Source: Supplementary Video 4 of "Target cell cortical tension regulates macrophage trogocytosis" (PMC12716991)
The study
The authors mix macrophages with antibody-coated target cells or lipid vesicles and ask what decides whether a macrophage engulfs a target whole (phagocytosis) or takes small pieces of its surface (trogocytosis).

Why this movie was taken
It is a close-up fluorescence view of live macrophages in contact with target cells. Macrophages are green: CellTracker Green CMFDA marks the cytosol and LifeAct GFP marks actin, so the two share a colour. The line is probably RAW 264.7 (mouse). Target cells are coated with AlexaFluor647 anti-CD47 antibody (magenta, surface) and their cytosol carries pHrodo, a dye that brightens at low pH (probably the yellow/orange). The caption is inconsistent about the targets: its title says HL60, its description says Jurkat T; the main text says HL60. Both are human blood-cancer lines. Single panel. The slanted black borders suggest a tilted or 3D-rendered view, but this is not stated. No clock or scale bar is visible in the frames supplied; frame interval and scale are not given.

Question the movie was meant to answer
What happens to the antibody-coated target cells, and to their surface and cytosol labels, where macrophages touch them?

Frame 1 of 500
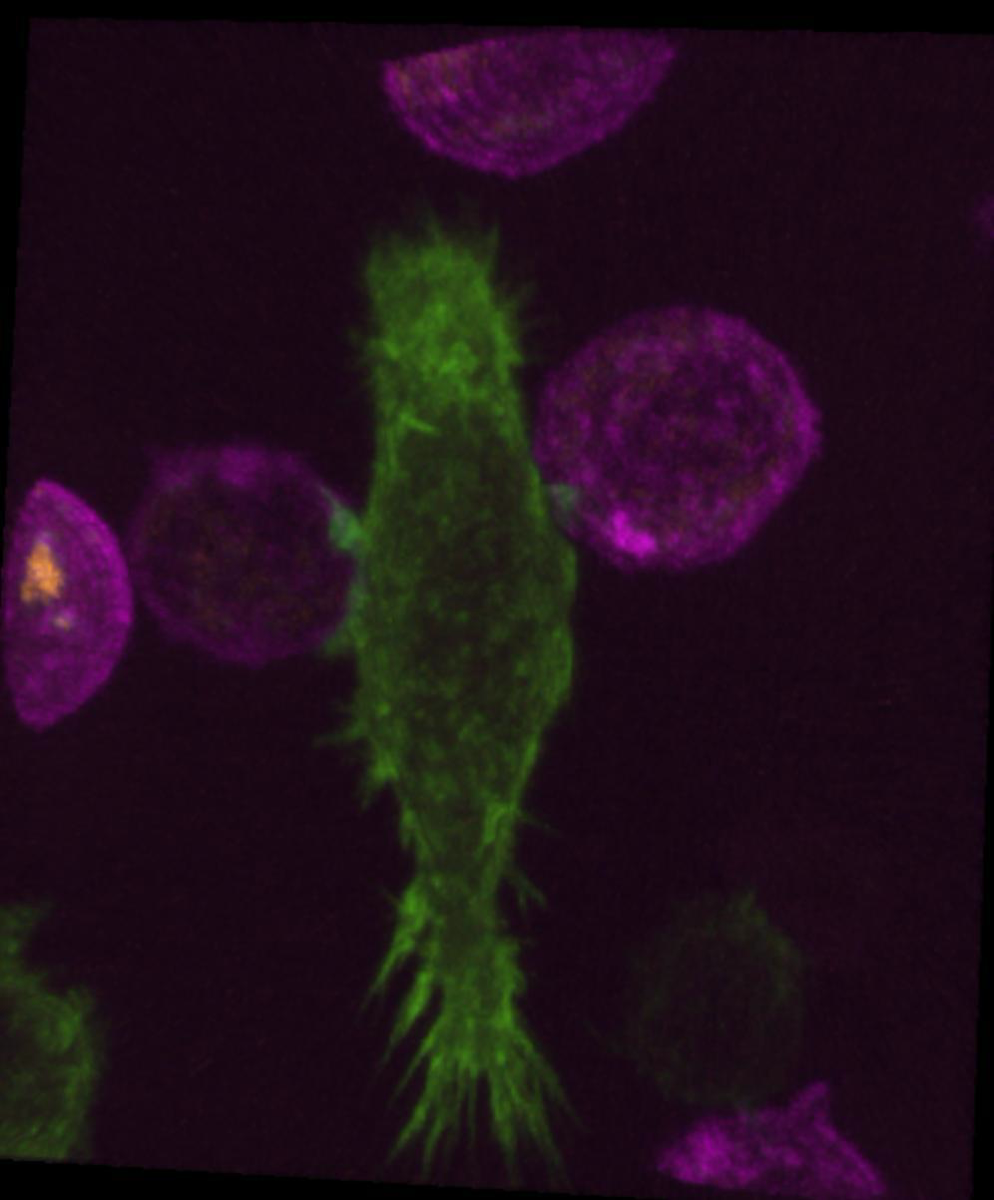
This macrophage already grips two antibody-coated target cells, one on each flank, but has engulfed neither. Anti-CD47 on the target surface gives it two cues: the antibody's Fc tails can engage the macrophage's Fcγ receptors, and CD47 may be masked from SIRPα, the inhibitory receptor it normally binds. In other work, clustered Fcγ receptors signal through Syk to drive actin assembly. The actin can spread as a cup around the whole target (phagocytosis) or pinch off bits of its surface (trogocytosis); the movie tests which happens here. Anti-CD47 follows target membrane, and pHrodo should brighten where target cytosol reaches an acidic compartment.

The macrophage is elongated, with a broad, actin-rich end and a narrow end splayed into spikes, probably retraction fibres or filopodia. Small LifeAct/CMFDA-positive protrusions touch each target, local footholds rather than encircling cups. Both targets remain round. One carries a dense anti-CD47 patch near its contact, perhaps antibody clustering or a membrane fold; the other is dimmer overall, which could be earlier membrane loss, uneven labelling or depth. No clear antibody or pHrodo signal lies inside the macrophage. The bright pHrodo spot sits within a target not touching this macrophage, probably its own acidic compartment, so pHrodo alone cannot prove uptake.

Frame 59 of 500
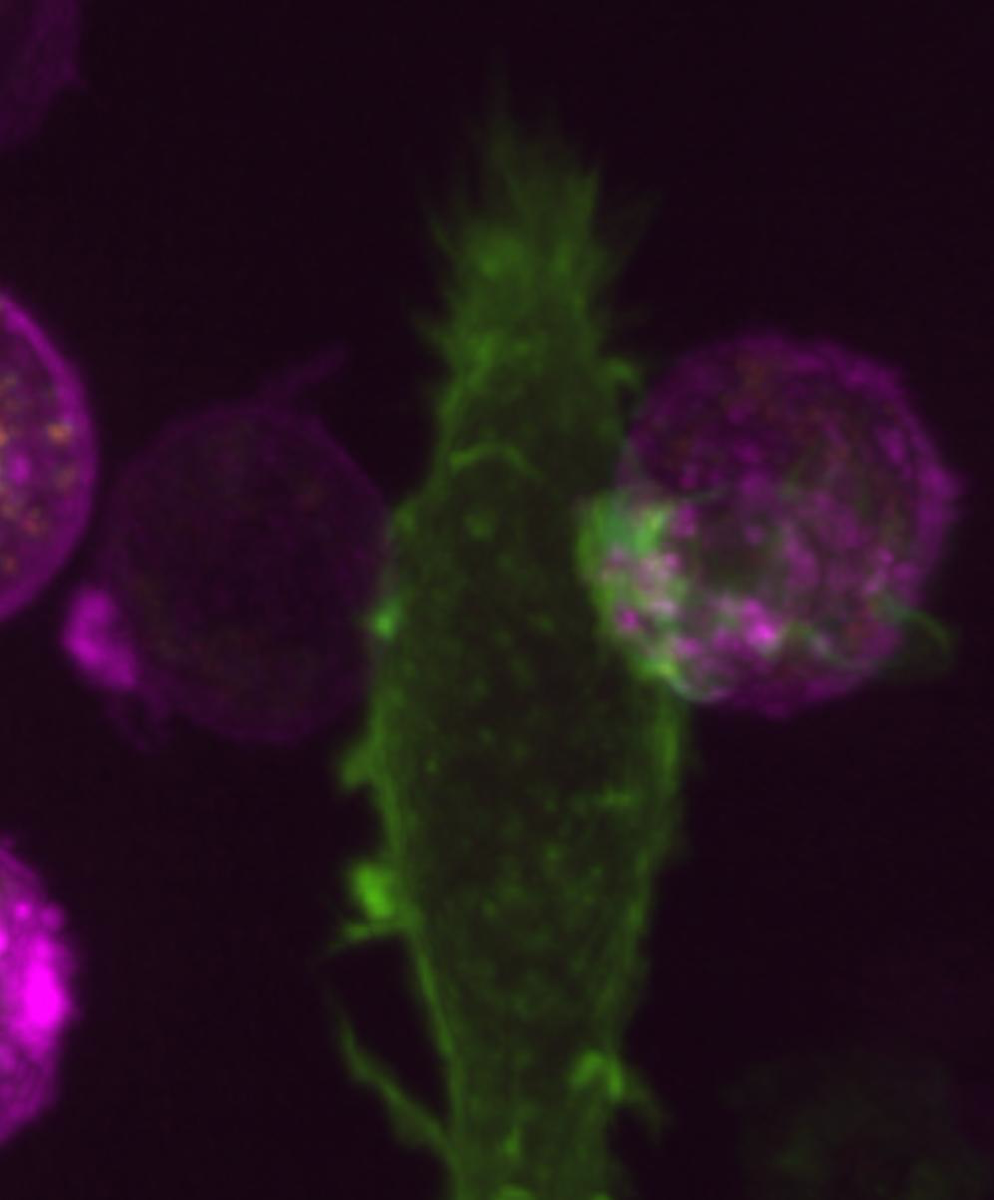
The macrophage turns its foothold on one target into a broad, actin-rich contact. Protrusions first finger onto the target, then spread into a meshwork across its near face, with one thin strand reaching toward the far edge. Anti-CD47 there is now clumped among the actin, consistent with Fc receptor engagement clustering antibody and driving local actin assembly. The clumps could be forming bites, but overlap in a projected view cannot show whether any have been severed. The target remains round and mostly exposed, with no clear antibody inside the macrophage body, so neither uptake route is established.

At the other target, a ruffle collapses to a small actin spot. That target's antibody gathers into a patch facing away from the macrophage, either by capping of cross-linked CD47 or in a uropod. Antibody-coated B cells gather their antibody in such a rear protrusion without any macrophage touching them (PMC3022012). Its dim surface therefore need not mean membrane was eaten.

The remodelling falls in three early steps. From frame 26 the cells stop changing and only the view enlarges, so the later stillness says nothing about uptake.

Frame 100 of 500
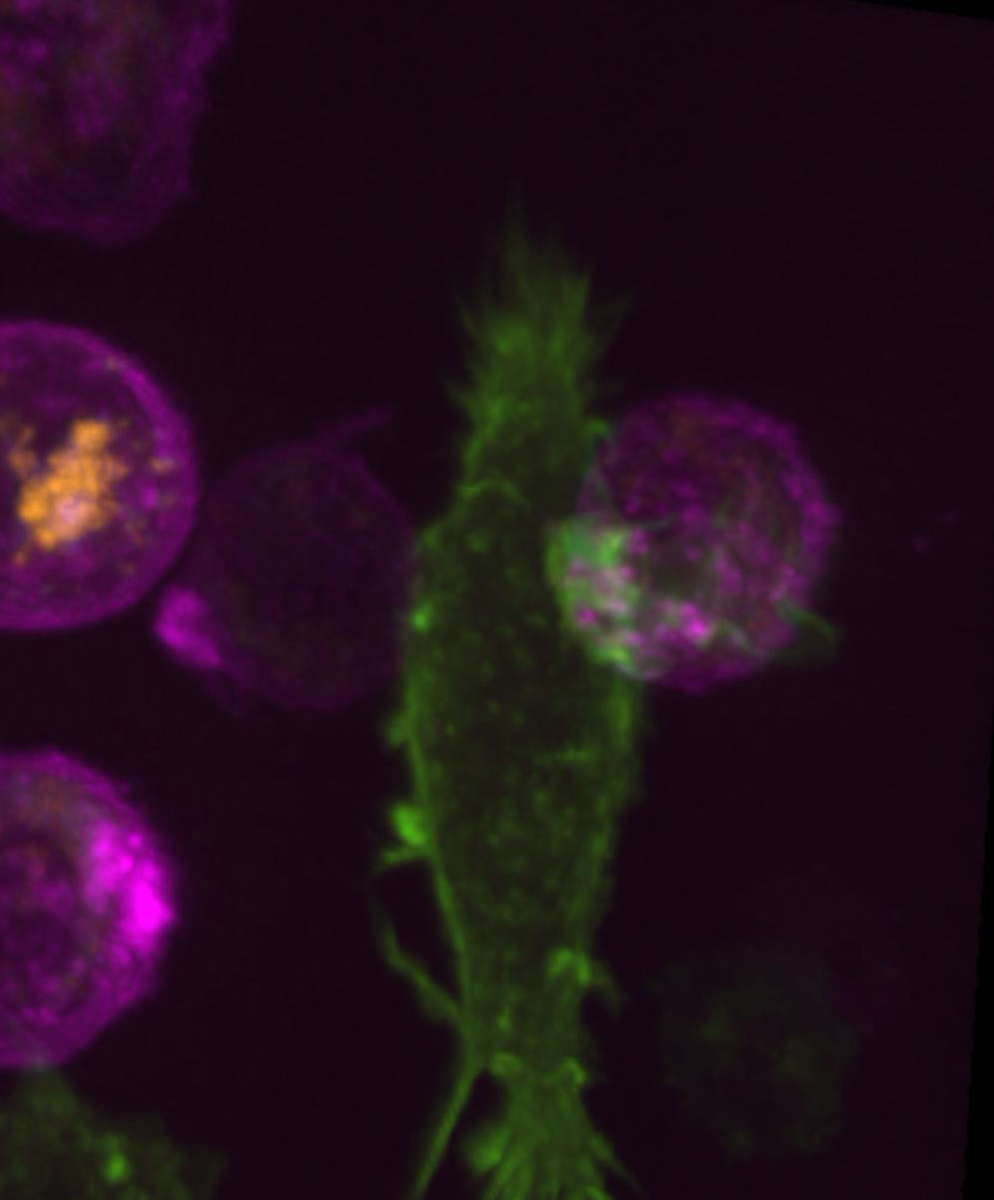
The macrophage and its targets show no clear new behaviour here. Their protrusions, actin spots and antibody patches persist while the view widens and turns, which fits a paused 3D rendering. The stasis therefore says nothing about whether uptake has stalled.

The changed angle does add some evidence. Actin strands and anti-CD47 clumps stay together at the broad contact as the target shifts against the macrophage, so they probably share a real interface rather than merely overlapping. Most of that target remains outside the actin meshwork, and the macrophage body still holds no clear antibody or pHrodo, so engagement is supported but internalization is not.

The wider view also supplies comparisons. One target has a bright internal pHrodo cluster inside an intact antibody rim, without touching this macrophage, again pointing to the target's own acidic organelles. Another bears a dense antibody patch across a gap from it, so patching alone is not evidence of biting, although a second macrophage lies close by.

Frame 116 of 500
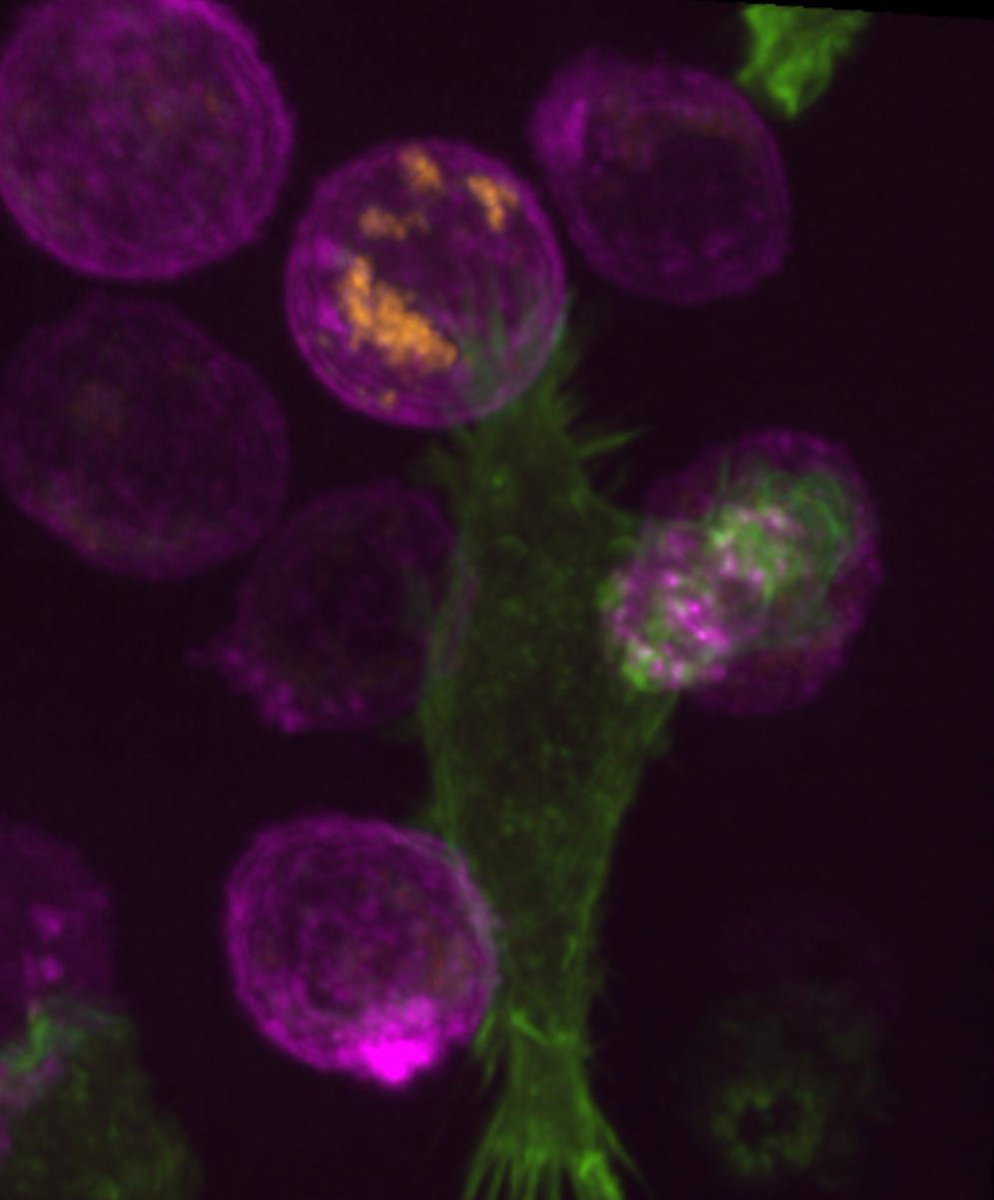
The macrophage is now working its actin deep over one target while recruiting others. The movie moves in jumps here, with the cells remodelling in two steps and holding still between them. At the broad contact, the LifeAct/CMFDA meshwork spreads across most of the target's visible face, then forms a swirl toward its far side. Anti-CD47 condenses into bright clumps within the meshwork nearest the macrophage, while much of the remaining surface looks dimmer. Fc receptor-driven actin is probably gathering antibody-bound membrane there. That could be an advancing phagocytic cup or many small bites; no clumps are clearly inside the macrophage body.

A thin process touches the shoulder of the heavily patched target, which next lies against the macrophage, perhaps reeled in. Its antibody patch points away from the contact, again favouring capping. The dim target's patch breaks into smaller clumps.

The macrophage's spiky end now overlaps the pHrodo-bright target. That pHrodo redistributes but stays within the target's antibody rim, so it still does not report uptake.

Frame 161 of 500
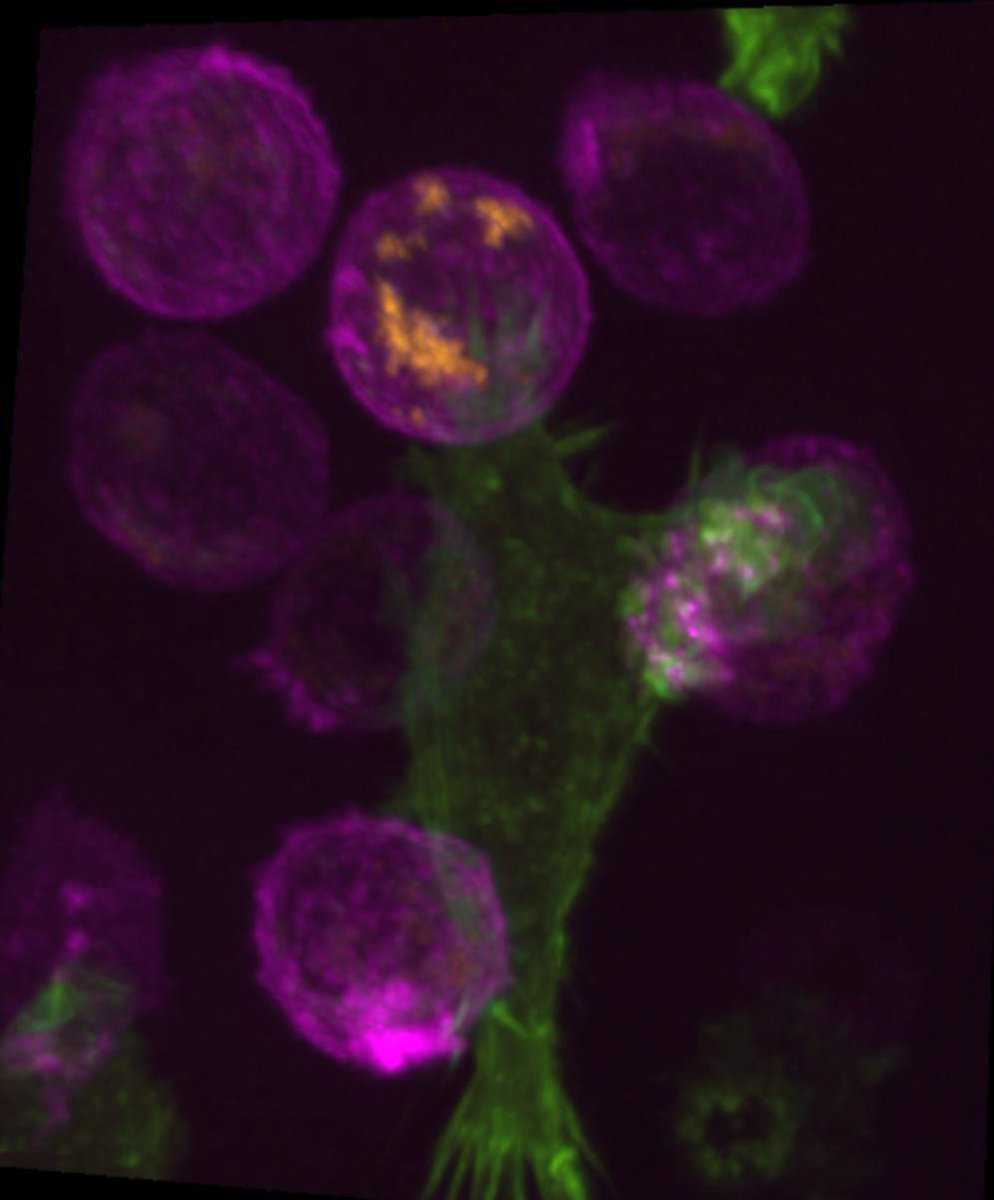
The macrophage and its targets show no clear new behaviour here. The view tilts, enlarges and pulls back while actin and antibody features persist, so playback is probably paused again and the stasis says nothing about uptake speed.

The tilt does clarify the contacts. At the most engaged target, anti-CD47 clumps line up along the border with the macrophage, with LifeAct/CMFDA-positive actin among them and sweeping over one side. Much of the far surface stays uncovered, so the earlier impression that actin spans most of this target depended partly on viewing angle. This lopsided contact could be a partial cup or a site of biting; no severed antibody-bearing piece is evident.

The dim and heavily patched targets now overlap the macrophage's flank more, but that arises with the tilt, so they probably sit partly above or below it rather than entering it. The macrophage's spikes likewise shift relative to the pHrodo clusters, suggesting they lie at a different depth, probably along that target's surface.

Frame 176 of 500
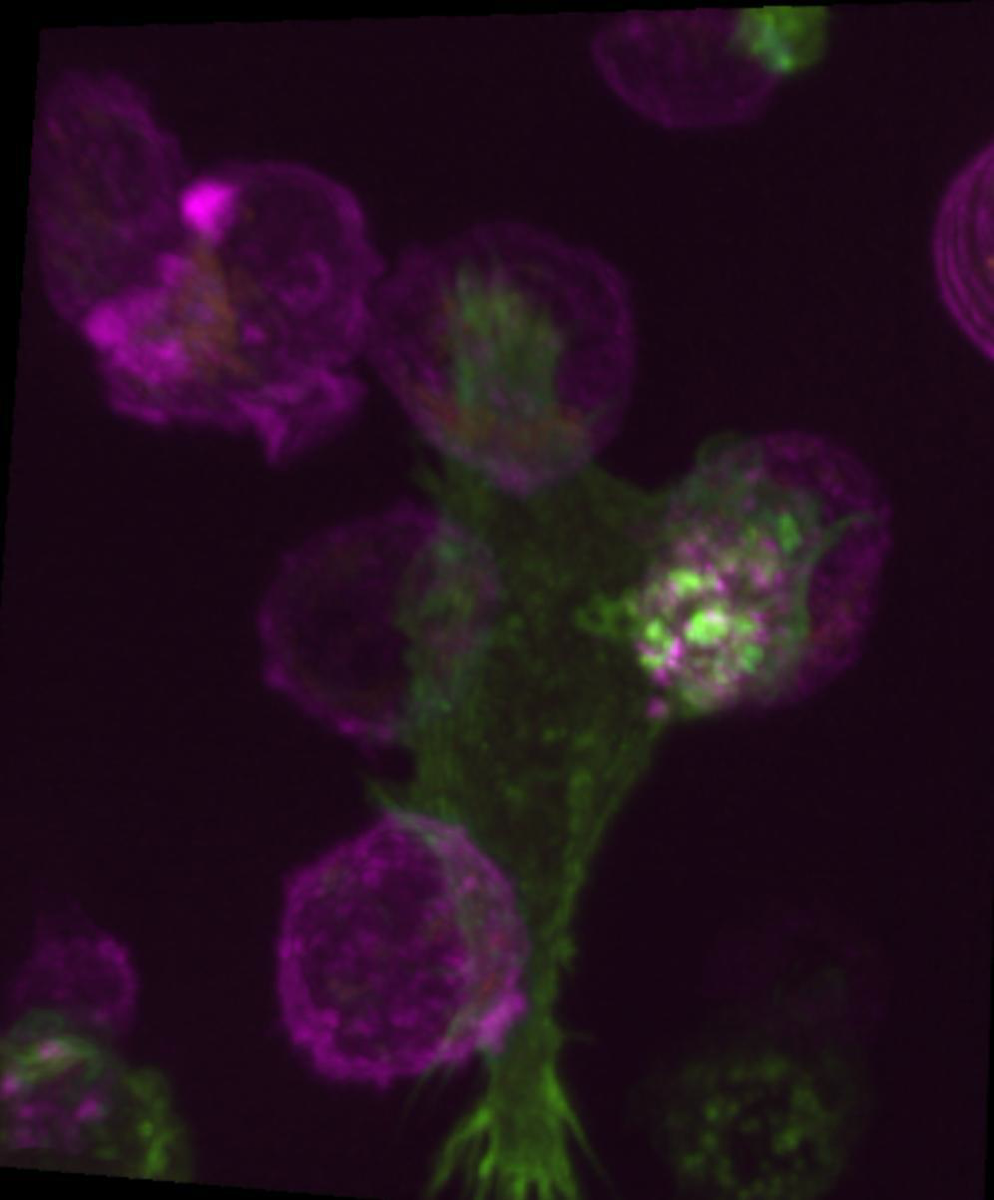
The macrophage is intensifying its grip on one target while exchanging another, and cell remodelling has resumed. At the most engaged target, the actin swirl first closes into a loop over the far side; then LifeAct/CMFDA-positive actin condenses into bright spots and small rings, with anti-CD47 clumps packed between them. This texture suggests many local Fc receptor-driven pulls on the membrane, more like nibbling than one smooth cup. The far rim remains exposed, and no severed piece can be followed into the macrophage.

The pHrodo-bright target apparently separates, its antibody rim still intact, then is no longer identifiable. This supports its pHrodo being its own. A dimmer target takes its place, and the macrophage end opposite the splayed fibres spreads an actin fan across it.

The heavily patched target's patch shifts toward the macrophage, then largely disappears. Rotation or dispersal could explain this as well as removal, since no matching antibody appears inside the macrophage.

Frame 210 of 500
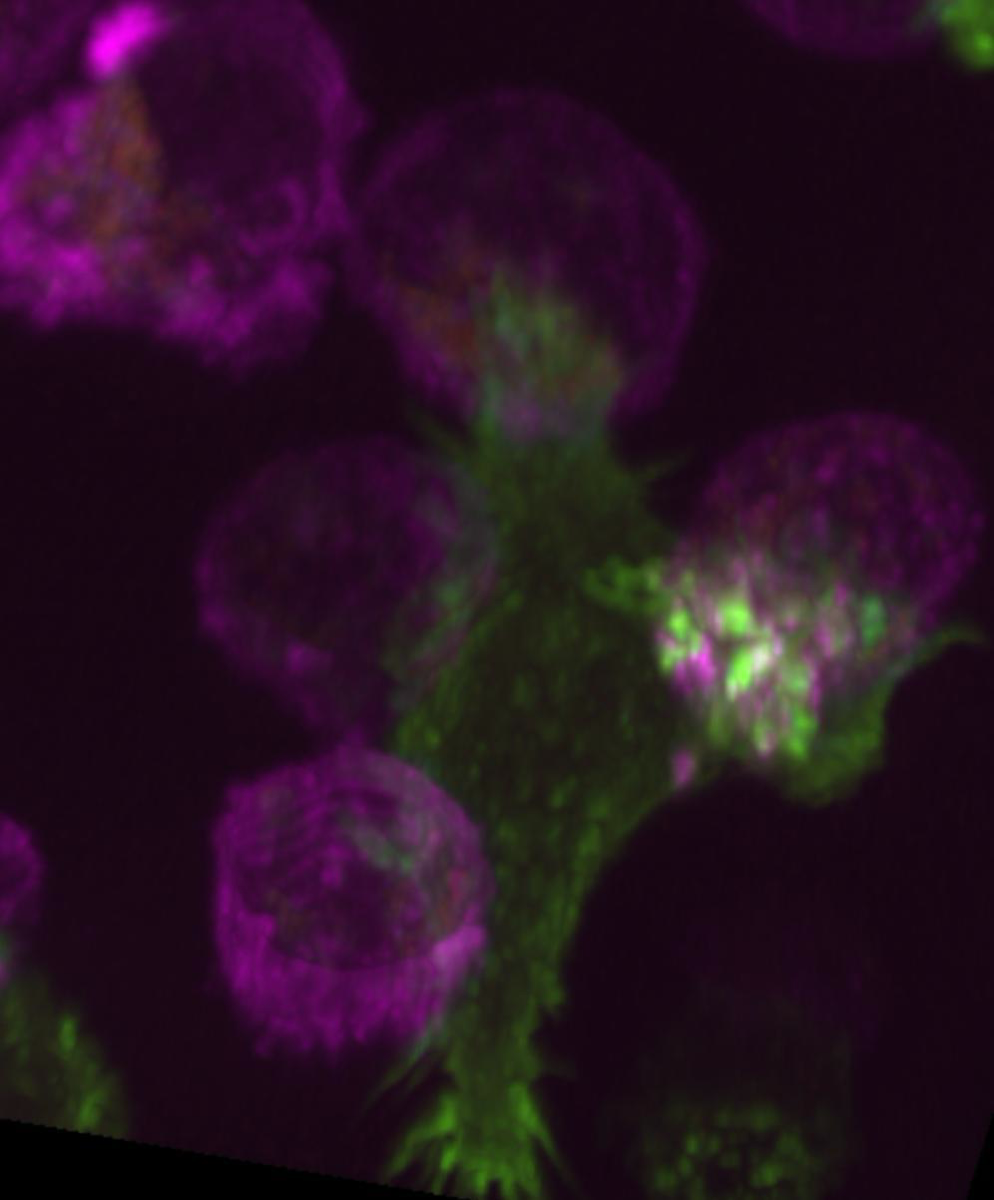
The macrophage and its targets do not visibly remodel here: the view tilts, enlarges and pulls back around a probably paused scene, but the new angle clarifies how the macrophage holds its targets. At the most engaged target, the actin spots and anti-CD47 clumps resolve into side-by-side columns packed between the two cells, though depth blur probably lengthens them. A thinner actin sheet extends under one side, and the rest of the target is bare. The earlier actin loop therefore looks like the edge of this sheet rather than a cup closing over the far side. Interdigitated membrane of this kind fits many local bites, but a stalled cup remains possible.

One small anti-CD47 spot now stands apart from the cluster and stays at the macrophage's margin. It could be a severed piece, or still tethered and outside.

The fan on the newer target likewise covers just one face. The formerly patched target looks brighter along one side, but that broad band is its side wall seen obliquely and smeared in depth. Its one truly dense spot is small and faces the macrophage, so where the rest of the patch went is not settled.

